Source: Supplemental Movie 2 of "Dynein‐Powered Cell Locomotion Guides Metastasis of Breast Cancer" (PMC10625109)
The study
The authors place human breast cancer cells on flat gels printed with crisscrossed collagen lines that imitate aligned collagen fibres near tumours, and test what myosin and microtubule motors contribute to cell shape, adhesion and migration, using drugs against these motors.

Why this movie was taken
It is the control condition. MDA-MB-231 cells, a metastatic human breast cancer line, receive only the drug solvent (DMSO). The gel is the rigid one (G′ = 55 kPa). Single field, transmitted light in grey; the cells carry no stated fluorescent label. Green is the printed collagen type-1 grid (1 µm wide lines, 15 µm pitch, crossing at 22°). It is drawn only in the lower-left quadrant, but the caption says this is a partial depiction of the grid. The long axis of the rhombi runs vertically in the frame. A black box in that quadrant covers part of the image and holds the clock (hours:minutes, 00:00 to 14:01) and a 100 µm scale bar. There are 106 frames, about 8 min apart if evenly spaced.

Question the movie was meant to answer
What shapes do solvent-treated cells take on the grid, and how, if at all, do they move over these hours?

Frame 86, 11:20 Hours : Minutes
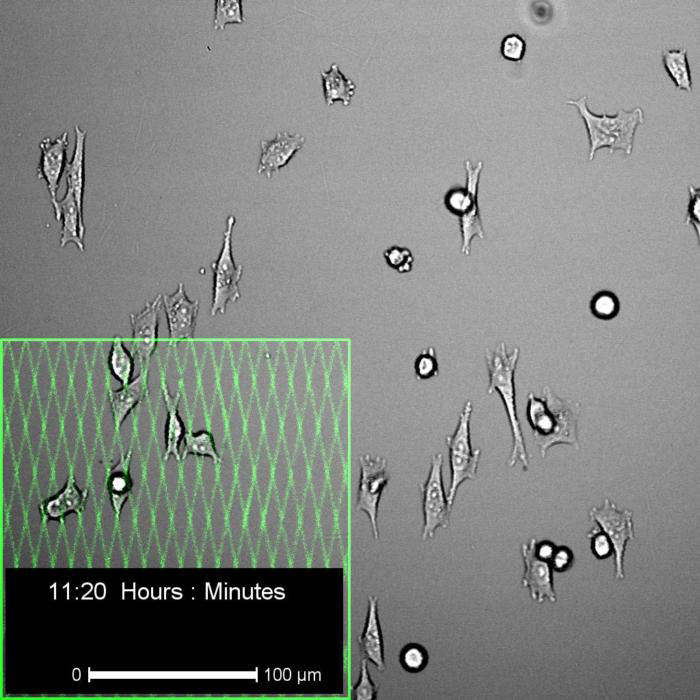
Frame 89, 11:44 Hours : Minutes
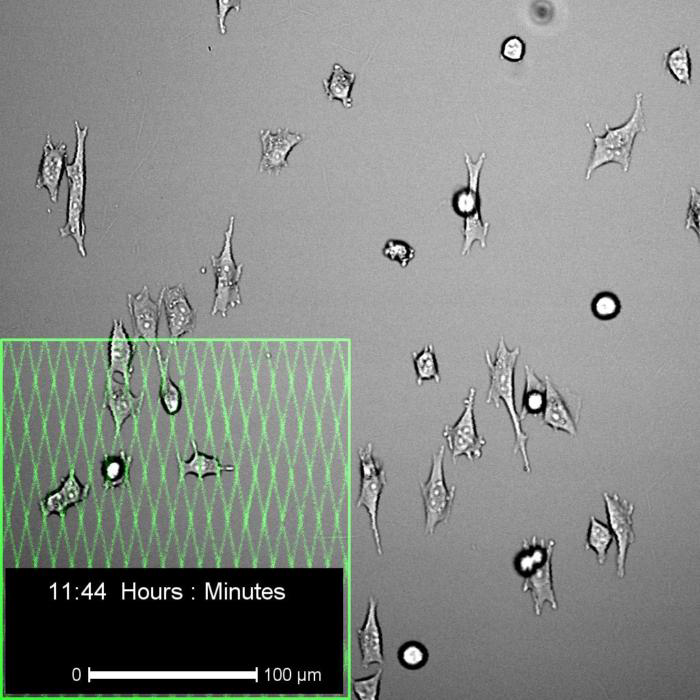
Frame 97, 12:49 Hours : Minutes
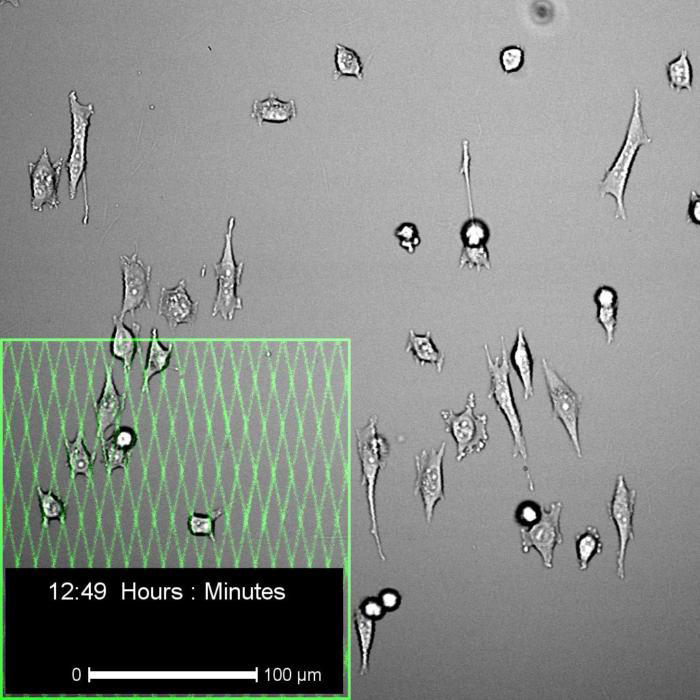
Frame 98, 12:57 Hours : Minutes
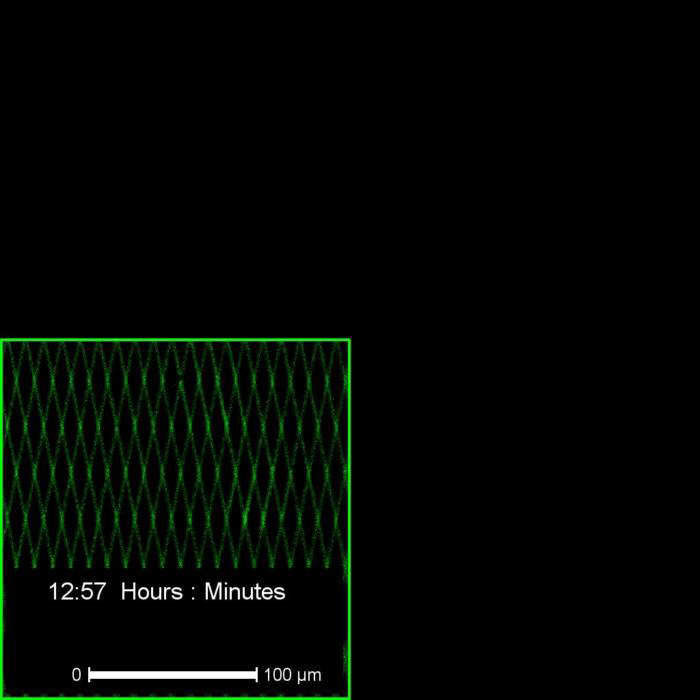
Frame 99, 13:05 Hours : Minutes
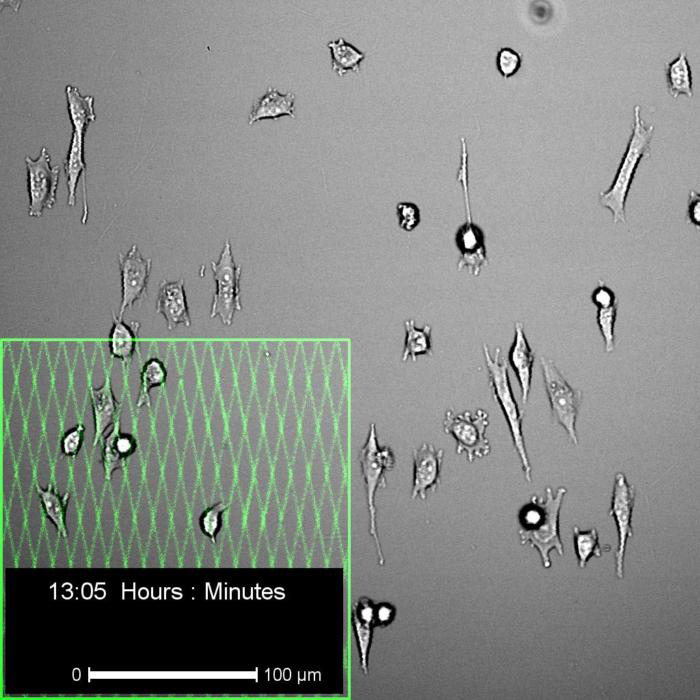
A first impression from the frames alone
A cell rounds while still strung between processes on the lines, then apparently gives one spread and one round daughter. Frames show a refractile ball centred on tapered processes at 10:24-11:20. The processes shorten to small feet by 11:36, and only a ball is seen at 12:00. At 12:24 a ball sits on a flat body, so the local count seems to rise by one. The round member stays round past 13:05 and becomes an elongated, bottle-like cell by 13:53. The notes do not follow this cell. Inference: a mitosis on line anchors with incomplete de-adhesion, in which one sister may inherit the footholds and spread first. In other cells, adhesion remnants are known to persist through mitosis and guide respreading. A second cell lying under a ball could look the same.

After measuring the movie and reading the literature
Round cell riding another, not a division
In this one case, what looked like a cancer cell rounding up on stretched anchors and dividing unequally is most likely two cells throughout: a small round cell sitting on a flat neighbour that later slips into view.

The decisive test, a nuclear or membrane label, cannot be run on this movie, and this is one event. With that limit, the pictures the first reader described are there, but the division is not supported.

The first reader saw a bright ball between processes on the collagen lines, then a ball beside a flat body, and proposed a division in which one daughter inherited the footholds. Full-rate frames show two cells much earlier. After divisions at frames 41-43 and 54-55 this spot holds a pile. At 68-72 four cells can be counted; two leave at 73-74, and two stay superimposed, with two sets of nucleoli or granules at 74-76. At 79-82 flat cytoplasm with its own nucleolus-like spot shows beside the ball, and a flat body like it is uncovered at 93-97. The count is two before and two after. The first reader's own caveat, a second cell lying under the ball, is the likely answer.

Size mostly agrees. The target ball's outer radius is 12.7 +/- 0.4 px in 13 hand-seeded frames. Four balls whose division is seen measure 14.5-16.25 px; nine measurements of fresh daughters give 11.5-13.4 px. No target value reaches the dividing range. Against this, the target does become slightly smaller after frame 94, about 4%, from 12.9 to 12.4 px; the verified division M1 shows about 17%. Two other large balls that I had counted as mitotic could not be followed to a division and were withdrawn. No cleavage is seen in 77-106. The flat cell is largely hidden at 87-92, so its continuity there is inferred.

What is seen is two cells before and after. What is untested is who owns each process, whether the two are sisters (tracks cross at 57-61), and why the rider stays round. Round cells against or over flat ones also appear elsewhere in this movie, and in 2 of 3 other movies opened; I did not count their frequency, and some of them are mitotic.

The passages read and Figures 2, 3, S1, S2 and S3 do not report this event. Asymmetric respreading is known with oncogenic Ras and non-mitotic rounding after partial de-adhesion is known. Nothing new is left standing.

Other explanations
1. Mitosis near 12:00-12:24 with incomplete de-adhesion, one daughter spread and one round (about 6%). For: ball, then ball plus flat body; a small (4%) fall in radius. Against: two cells already at 73-82, ball never of dividing size (0 of 13 hand-seeded frames), no cleavage frame.
2. One rounded interphase cell, with the flat body crawling in from a neighbour (about 3%). For: interphase cells can round after partial de-adhesion. Against: no arrival seen at 92-94; the flat body appears in place under the ball.
3. Dying or detached ball stuck on a live cell (about 1%). Against: it elongates at 103-106.

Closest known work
PMC7614879 (opened, passages), nearest to the first reading: in MCF10A, oncogenic Ras severs retraction fibres and 37% of divisions respread asymmetrically (ratio at least 2). Differs: no division is shown here.
PMC10165398 (opened, passages), nearest to the corrected reading: interphase cells actively round on partial de-adhesion. Same: a non-mitotic round cell. Differs: forced detachment there.
PMC3773336 (opened, passages): cells with contact inhibition of locomotion do not crawl over neighbours. Differs: neural crest, no rounded rider.
PMC10104879 (abstract only): mitotic cells weaken matrix adhesion and strengthen cell-cell adhesion.
Left as new: nothing established.

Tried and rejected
Automatic bright-core detection over the field: picked up elongated cells, missed early balls, output cut after frame 96. Replaced by hand-seeded ring fitting. Automatic chaining of the ring failed at 94-97. Two presumed mitotic controls were withdrawn because their division could not be followed. Assigning the rider to one division: unresolved. Two literature searches on cells riding over cells found nothing relevant, which is not evidence of absence.

